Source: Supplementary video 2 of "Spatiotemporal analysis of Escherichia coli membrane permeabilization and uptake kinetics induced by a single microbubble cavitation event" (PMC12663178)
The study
The authors make a single micrometre-sized cavitation bubble grow and collapse close to a layer of Escherichia coli (strain MG1655) attached to poly-L-lysine-coated glass. A laser heats a magnetic bead to form a small starting bubble, and a tension wave from a spark discharge makes it expand and collapse within about 12 µs. Maximum bubble radius was 29.7 µm in the case analysed.

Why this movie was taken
It is the full fluorescence time lapse of the cell layer. Red is propidium iodide (60 nM in the medium), a dye that cannot cross intact membranes and brightens on binding DNA. The magnetic beads, large round objects, are autofluorescent in this channel; the bead at the image centre marks the bubble site. Single panel, widefield epifluorescence, one image every 0.5 s for about 10 min, clock in seconds. Scale bar probably 20 µm, judging by the stated field size. It is not stated whether the 0 s frame precedes the collapse; imaging paused about 3 s around it.

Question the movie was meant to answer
Does the propidium iodide signal in the cell layer change over time and with position relative to the bubble site, and how?

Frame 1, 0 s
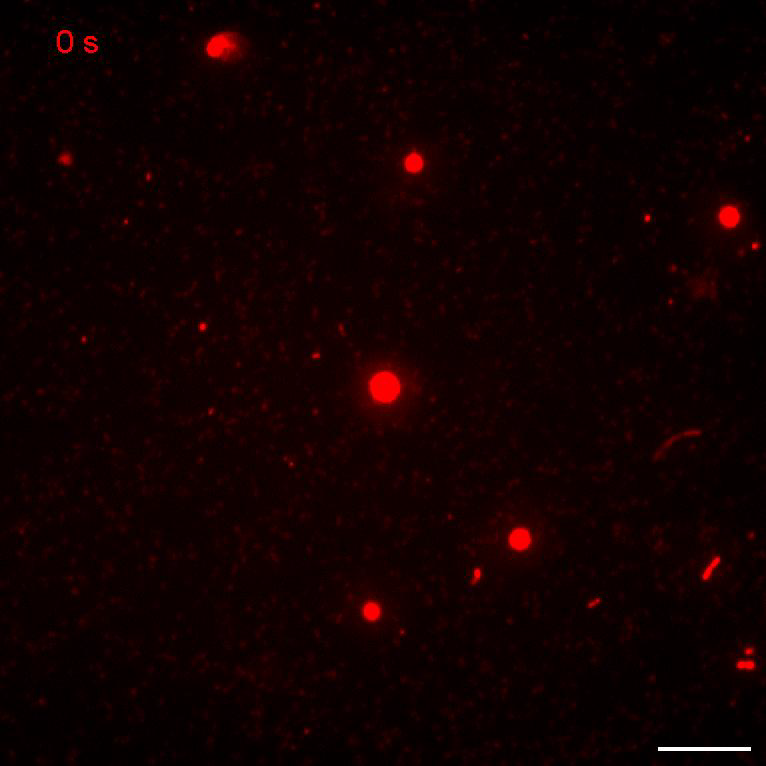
Most of the attached *E. coli* are excluding propidium iodide, so the layer is almost invisible and its density can't be judged in this channel. Each cell is enclosed by an outer membrane, a thin peptidoglycan wall and an inner membrane. The inner membrane holds ion gradients and turgor and keeps this charged dye away from the chromosome. If the envelope is breached, propidium enters, intercalates into DNA and brightens severalfold, so the signal reports lost barrier function. It does not by itself prove death, since a pore could reseal after dye has entered.

The experiment asks whether the microsecond flows and stresses of one collapsing bubble open these envelopes, how far out, and how quickly dye then gets in.

A few cells are already permeable: short bright rods and a dimmer curved filament, probably a cell that grew without dividing, lie mainly on one side of the field, roughly 45 µm or more from the central bead and so beyond the maximum bubble radius. Smaller specks could be debris or faintly stained cells. The round beads shine by autofluorescence. No stained cluster surrounds the bubble site, which fits either an undisturbed layer or one just hit, with too little dye yet bound to see.

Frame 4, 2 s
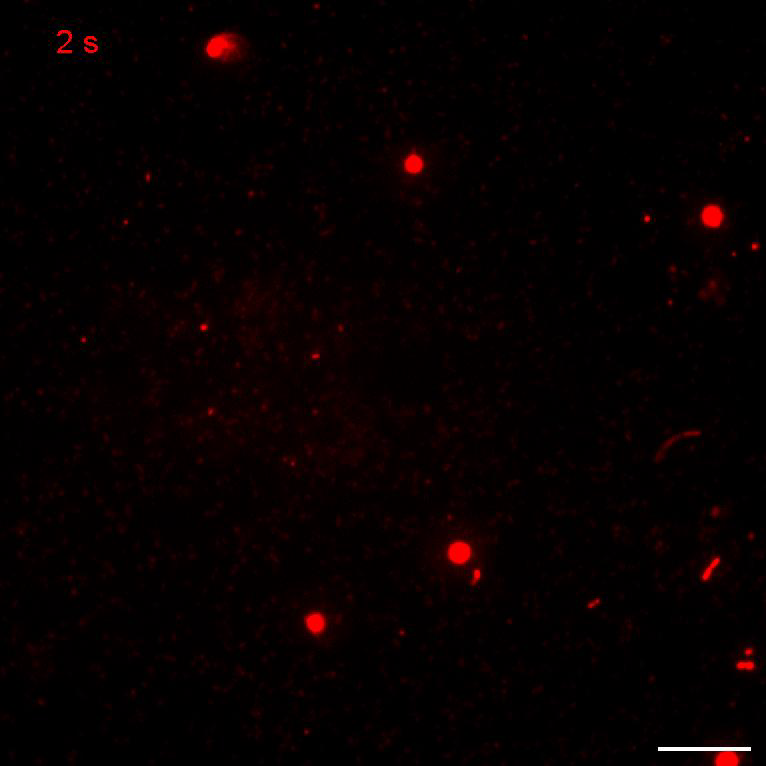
The bubble has now almost certainly grown and collapsed, so the 0 s frame was the layer before the hit, which settles the earlier ambiguity. The central bead is gone by 1 s. Two other beads have moved about 13 µm and a third about 4 µm, all toward the same side rather than outward from the site, and they hold position to 2 s. In the authors' high-speed recording of this field, those beads barely move for the first 17 µs, while a patch about 20 µm wide loses its dense cell layer at the collapse. A slower bulk flow during the imaging pause therefore probably carried the beads.

The already permeable rods and the filament kept their positions, so poly-L-lysine still holds them 45 µm or more out. Two faint specks about 16 µm from the site also stayed, although whether these are cells is unclear.

No new distinct stained cells appear by 2 s. A very faint patchy haze lies on the side toward which the beads moved, perhaps the first dye entering cells torn loose and carried the same way. Lack of bright staining doesn't show intact envelopes: at 60 nM, few propidium molecules reach each cell per second, so even freshly breached cells would probably brighten slowly.

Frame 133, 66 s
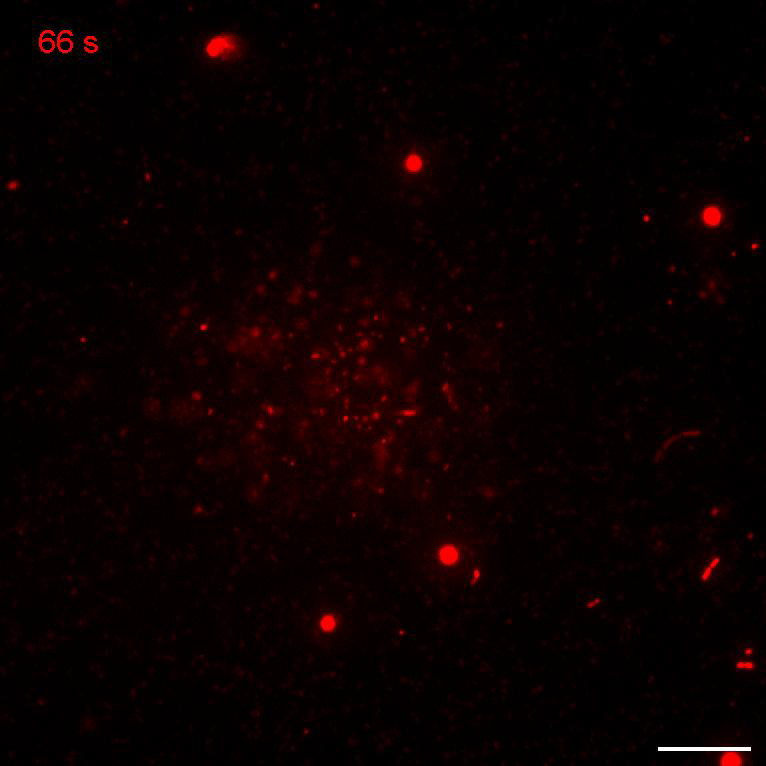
Propidium is now accumulating in *E. coli* around the bubble site, so the collapse has evidently breached envelopes there. Fixed spots about 7–15 µm from the site have brightened roughly tenfold since 2 s, most of it within the first 50 s, whereas staining farther out has barely begun. A collapse lasting microseconds followed by tens of seconds of brightening fits slow dye entry through lasting holes at 60 nM.

Two populations seem to be present. Within roughly 15 µm, many small spots and a short rod about 8 µm from the site stay sharp and hold position, so these are probably injured cells still stuck to the glass. Spots shorter than a rod might be partly stained nucleoids or cell fragments. Blurred patches are perhaps detached cells or released DNA above the focal plane. They first gather up to about 45 µm out on the side toward which the beads had jumped, then drift back toward the site as a group, so the early displacement of the liquid is slowly reversing.

The old permeable rods and filament only dim slightly, and little new staining appears around them. Two displaced beads now wander by a few micrometres.

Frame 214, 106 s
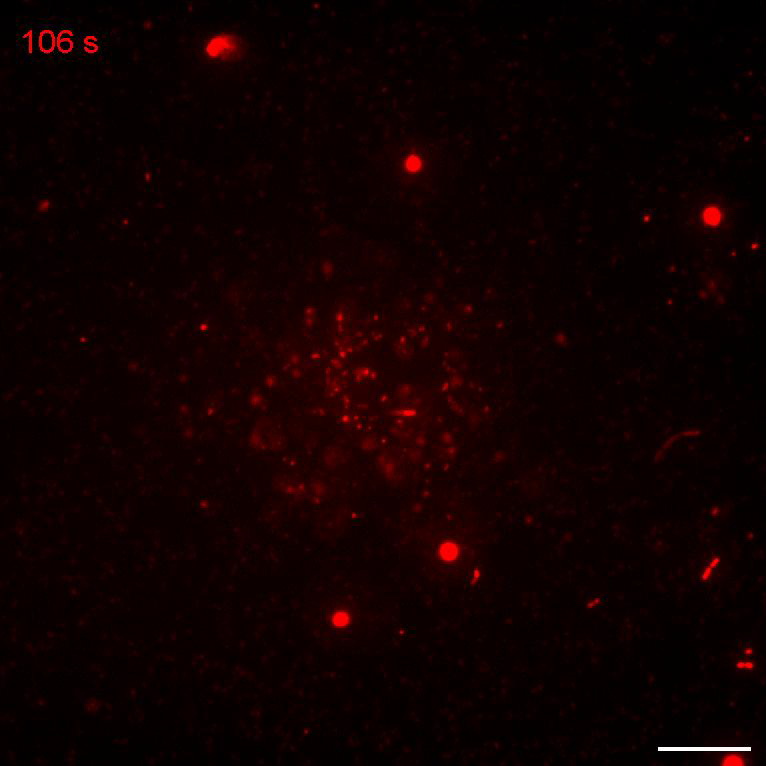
The injured *E. coli* around the bubble site continue to take up propidium slowly over these 40 s, with no sudden jump. The attached rod near the site brightens by about a quarter, and many small spots around it hold their places with a smaller gain, so their envelopes have probably not resealed to exclude dye. They remain dimmer than the old permeable rods, perhaps because many exposed chromosomes close together compete for scarce dye.

The loose stained material has redistributed: blurred patches that reached far out on one side have thinned or moved, while others now lie on the opposite flank. The cloud as a whole has shifted back across the site, so a weak drift carries it while individual bodies also wander and change focus, as detached cells diffusing above the glass would; released DNA remains possible. Most staining now lies within about 30 µm of the site, close to the maximum bubble radius, but moving material blurs that boundary.

A diffuse background has begun to rise across the whole field, even far from the site. It could be dye bound to material released into the liquid, or an imaging effect, so only signal above it reports injured cells. Farther out, the permeable rods and filament look nearly unchanged and few new stained cells appear, so injury still looks local at this stage.

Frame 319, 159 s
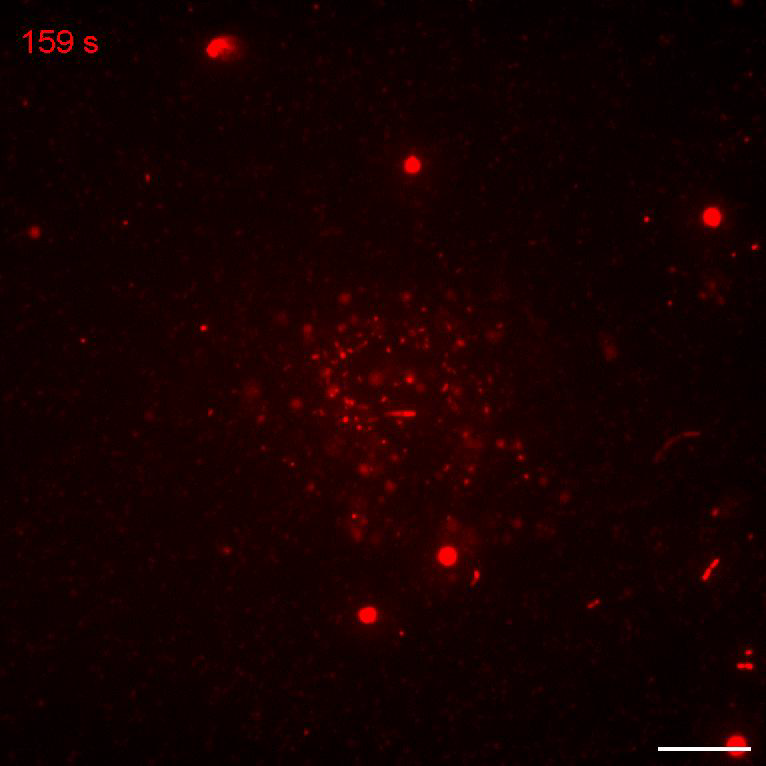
The attached injured *E. coli* near the bubble site remain leaky more than two and a half minutes after the collapse. In the rod about 7 µm from the site, staining that was strongest toward one end now extends more evenly along roughly 5 µm. Dye may be reaching DNA farther from a local breach, or a second nucleoid may be staining more slowly; a slight tilt off the glass could also contribute. Spots within 15 µm hold position with little further gain, so most of their uptake is over. By contrast, dimmer fixed spots about 15–45 µm out are now slowly brightening, which suggests that cells farther from the collapse are also leaky but admit dye more slowly.

The loose stained material keeps redistributing: its far flank thins while dim spots spread out to about 45 µm on the opposite side. These spots shift while attached cells stay still, so here already injured material is being transported, probably detached cells or DNA. One bead moves about 6 µm and others much less, so a uniform drift can't explain everything. The distant permeable cells keep their shape and place but have dimmed a little since the start, as bleaching would cause, so the slow gain nearer the site is not a general brightening of cells.

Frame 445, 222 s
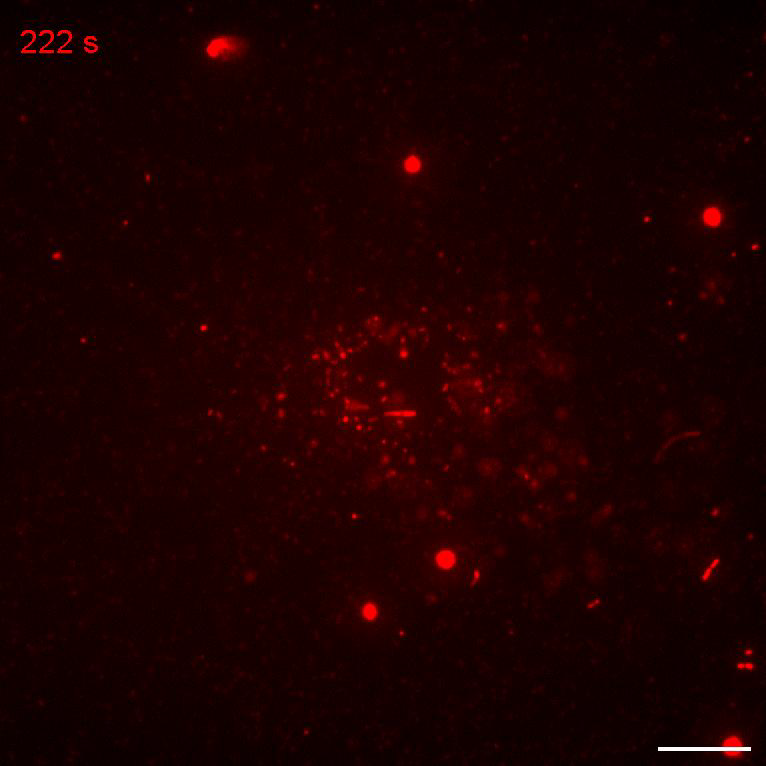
The injured *E. coli* closest to the bubble site stay permeable, and their staining is now close to steady. The rod about 7 µm from the site is slightly brighter and more even along its length, which supports dye reaching the rest of its DNA. Most sharp spots within 15 µm hold position with little gain, perhaps because their accessible DNA is nearly in balance with scarce propidium.

Farther out the attached layer is still changing. Dozens of dim, fixed spots between about 15 and 45 µm brighten gradually by roughly a quarter to a half over this minute, although the old permeable cells slowly fade. Continued uptake through smaller or fewer breaches would fit; envelopes failing with a delay would also.

The loose stained material is leaving the site. Blurred spots thin out over the centre and spread irregularly on one flank, the faintest to about 60 µm, probably as detached cells or DNA carried by diffusion and a weak flow. With that haze thinner, attached spots form a broken ring around a sparsely stained gap that drifting bodies still partly cover. It matches the patch of layer lost at collapse in the authors' high-speed recording.

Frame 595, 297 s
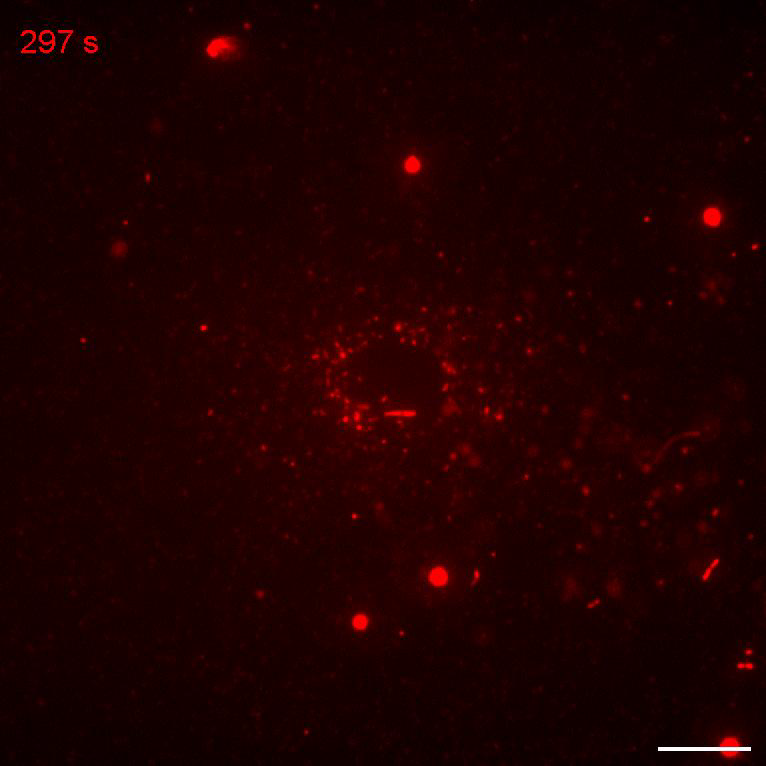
The attached, permeabilised *E. coli* now form two zones. Next to the bubble site, the rod and many sharp spots hold position with no clear further gain, so dye uptake there has nearly levelled off, and nothing suggests their envelopes have resealed. Between about 15 and 45 µm, dimmer fixed spots have gained a fifth or more since 222 s, so the stained area still widens as slower cells fill with dye. They brighten in place, unlike the drifting material.

With overlying material gone, the central gap measures about 20 by 14 µm. It looks darker than the faintly stained zone around it and matches the bare patch that the authors' high-speed recording of this field shows at the collapse. Cells were therefore stripped away here; they are not intact cells excluding dye.

Loose spots have spread to about 65 µm on one side, around the old filament. A bright particle on the opposite side moved about 13 µm the same way while blurring, which fits a weak flow. Two beads crept 3–4 µm on a different course, perhaps because they lie nearer the glass. The distant permeable rods and filament dim slowly, probably by bleaching.

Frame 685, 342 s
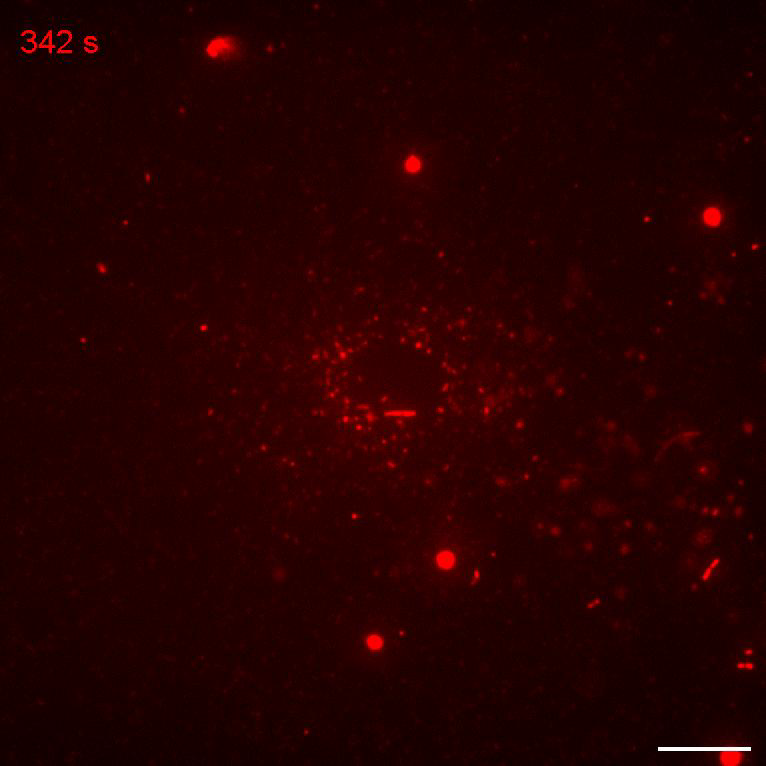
The attached, permeabilised *E. coli* near the site have changed little over these 45 s. The rod beside the site and most small spots on the rim's far side from the loose cloud keep their place and brightness, so these envelopes show no sign of releasing stained DNA, and dye uptake is near its plateau. Dim fixed spots beyond about 25 µm still brighten slowly, so the outer part of the injured zone lags the rim. The dark central gap persists without filling in, as expected where cells were stripped away.

Part of the rim was not attached: several bright spots on its upper edge and on the side facing the loose cloud have moved or gone, so the ring of fixed injured cells is patchier than it looked.

The loose material keeps thinning and shifting focus, with faint spots now 75–80 µm out. One of them appears abruptly near the distant rods and then holds still, so stained debris or cells are beginning to settle there. The particle credited earlier to a weak flow has turned back, moving about 6 µm the other way and sharpening, and two beads wandered 4–5 µm in different directions. Diffusion could explain those distances, weakening the flow reading, although the one-sided cloud still suggests some drift. The distant permeable rods change little over this interval.

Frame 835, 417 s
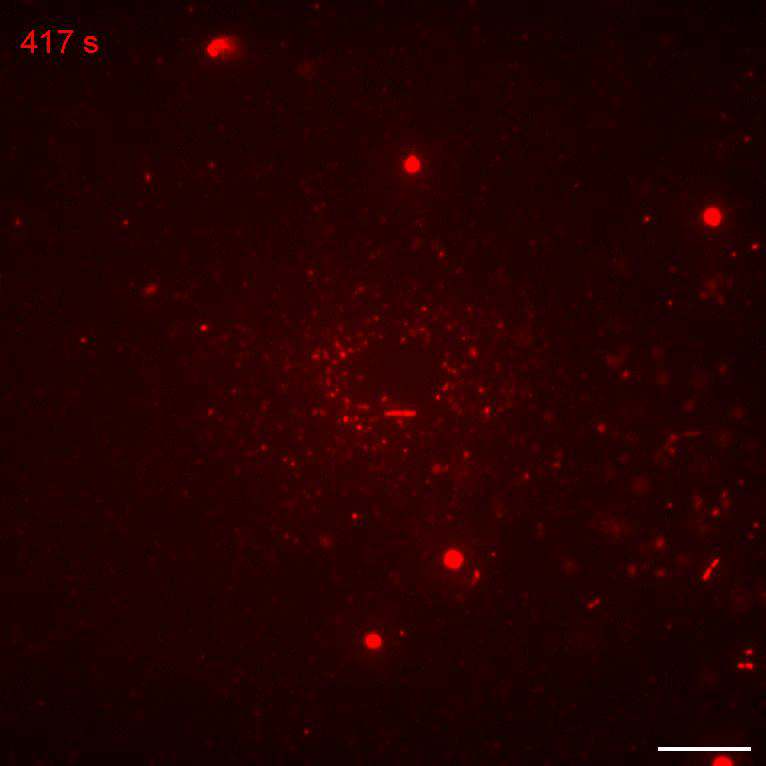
The attached, permeabilised *E. coli* next to the site have reached a steady state nearly seven minutes after the collapse. The rod beside the site and most fixed spots on the rim keep their place and brightness, and the gap stays dark. Dye entry and binding there are probably close to balance with bleaching, with no visible loss of stained DNA. The dim fixed cells about 15–45 µm out are still gaining slightly and are only now approaching their own plateau.

The larger change is in the loose material. The zone between the rim and the cloud is emptying as blurred spots shift outward and thin. Some of them land: several sharp spots appear in single steps 65–85 µm from the site, near the distant rods, and then stay put. A fixed cell taking up dye brightens gradually, so these are probably stained cells or debris settling onto the glass, not injury at that distance. The particle that had turned back has now travelled about 11 µm toward the cloud side, largely stepwise in one direction, which partly restores the weak-flow reading. Nearby beads instead shift back and forth by about 2 µm, so diffusion and height above the glass probably matter too.

The old filament now looks interrupted, but loose spots are crossing it and its arc appeared continuous shortly before, so this isn't evidence of breakage.

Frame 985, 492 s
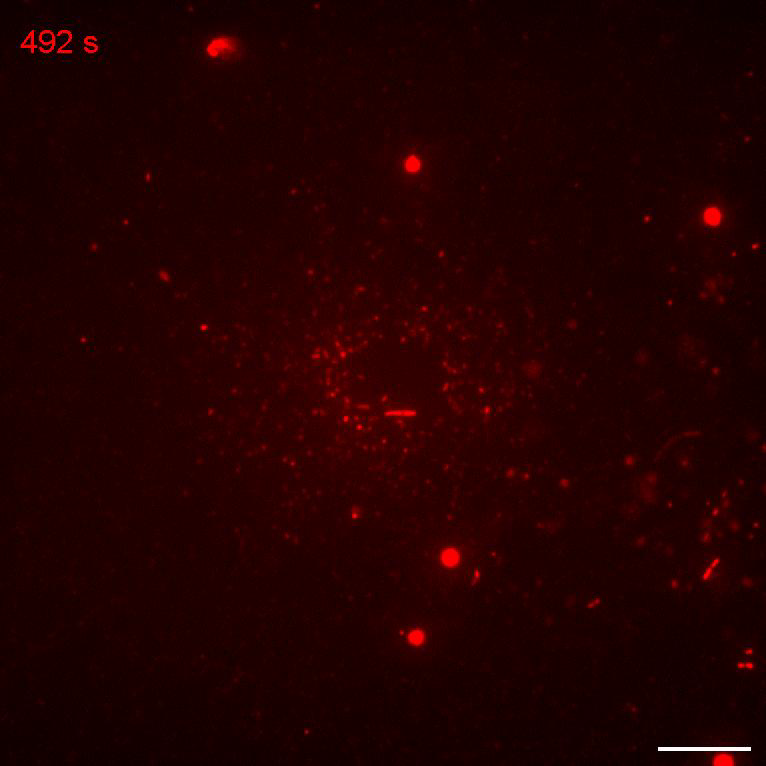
The attached, permeabilised *E. coli* near the site stay at their plateau, and the slower cells farther out, to about 45 µm, have nearly joined them with only a small further gain. The rod beside the site and most fixed spots keep their place and brightness, and the gap stays dark, so envelopes open for more than eight minutes show neither exclusion of dye nor clear loss of stained DNA. As overlying spots clear from the rim facing the cloud, a faint, fixed, elongated body about 3–4 µm long shows through, probably another attached cell holding less bound dye.

Loose material is still leaving: the cloud thins, several blurred spots near that rim are gone, and another stained body has settled near the distant rods. The bead farthest below the site barely moved for 25 s, then travelled about 9 µm toward the cloud side, mostly within the next 40 s, while its neighbour jittered by 1–2 µm. It may have come free of weak adhesion and been carried by flow, although diffusion isn't excluded.

The old filament again forms one continuous arc, confirming that it hadn't broken, but it and the distant rods have faded well below their starting brightness, as bleaching would cause.

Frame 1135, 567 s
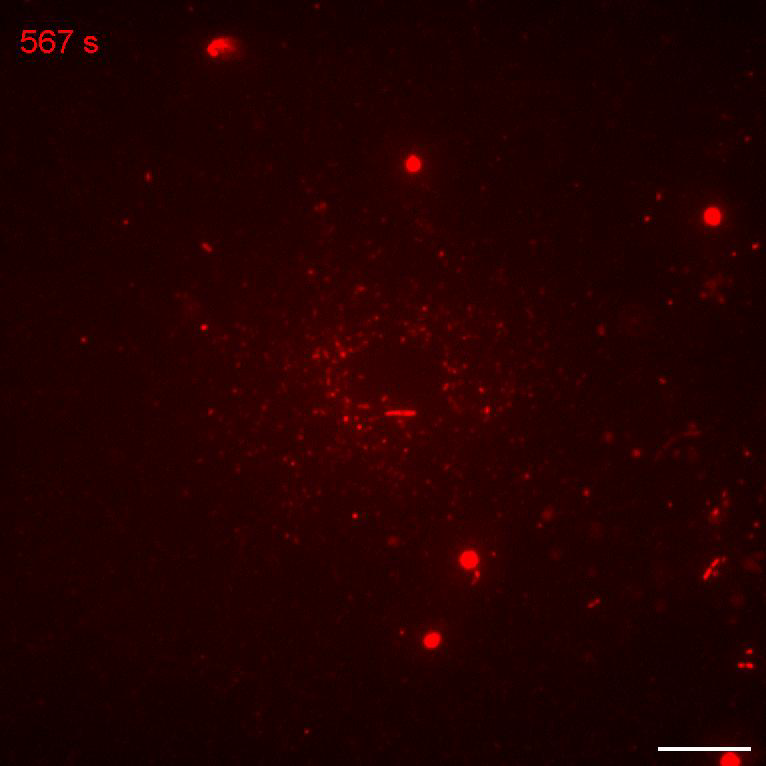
The attached, permeabilised *E. coli* remain at their plateau more than nine minutes after the collapse, with the rod beside the site and the fixed spots around the dark gap nearly unchanged in place and brightness. The long-permeable distant cells have meanwhile faded since 0 s, the rods by about 30% and the filament by about half. Bleaching under repeated exposure is the likely cause, although loss of DNA would look the same. A flat signal near the site may therefore hide slow continued dye binding.

The loose cloud keeps thinning. A stained spot now lies beside one old permeable rod, probably a drifting cell or DNA passing or catching there, rather than new staining.

The wandering particle has moved another 11 µm toward the cloud side in fairly steady steps. The two neighbouring beads below the site mostly jitter, then shift about 3 µm that way within the same 12 s. This shared motion favours weak flow over independent diffusion, although magnetic coupling between the beads could contribute.

Attached injury is densest just outside the gap and thins out to about 45 µm, or 1.5 maximum bubble radii. Its stained area widened over minutes because the outer cells filled with dye later, and one brief event would be enough to cause that.

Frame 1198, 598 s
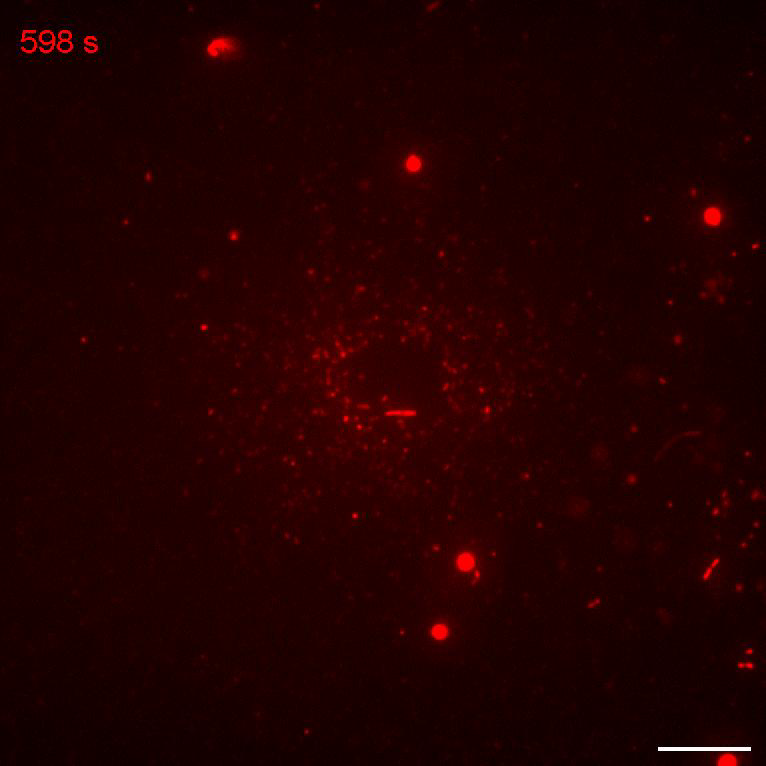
The attached, permeabilised *E. coli* end the ten minutes at their plateau: the rod beside the site, the fixed spots around the dark gap and the dimmer ones farther out hold their place and brightness. Their envelopes show no sign of resealing, and their stained DNA is largely retained.

Loose injured material is still moving. The stained spot beside the old permeable rod is gone within about 20 s, leaving that rod unchanged, which confirms it was passing material, not new injury. Faint spots keep shifting and changing focus near the filament, whose continuous but faded arc is clear again.

The wandering particle barely moves for about 10 s, then travels roughly 6 µm toward the cloud side, still consistent with weak flow. The neighbouring beads instead jitter and end about 3 µm closer together, so their earlier shared shift is weaker evidence for flow; magnetic attraction or diffusion could explain it.

Overall, one collapse stripped cells at the centre and probably permeabilised others in numbers that fall with distance, to about 1.5 maximum bubble radii. Cells next to the gap stained within about a minute or two, and those farther out over several minutes.

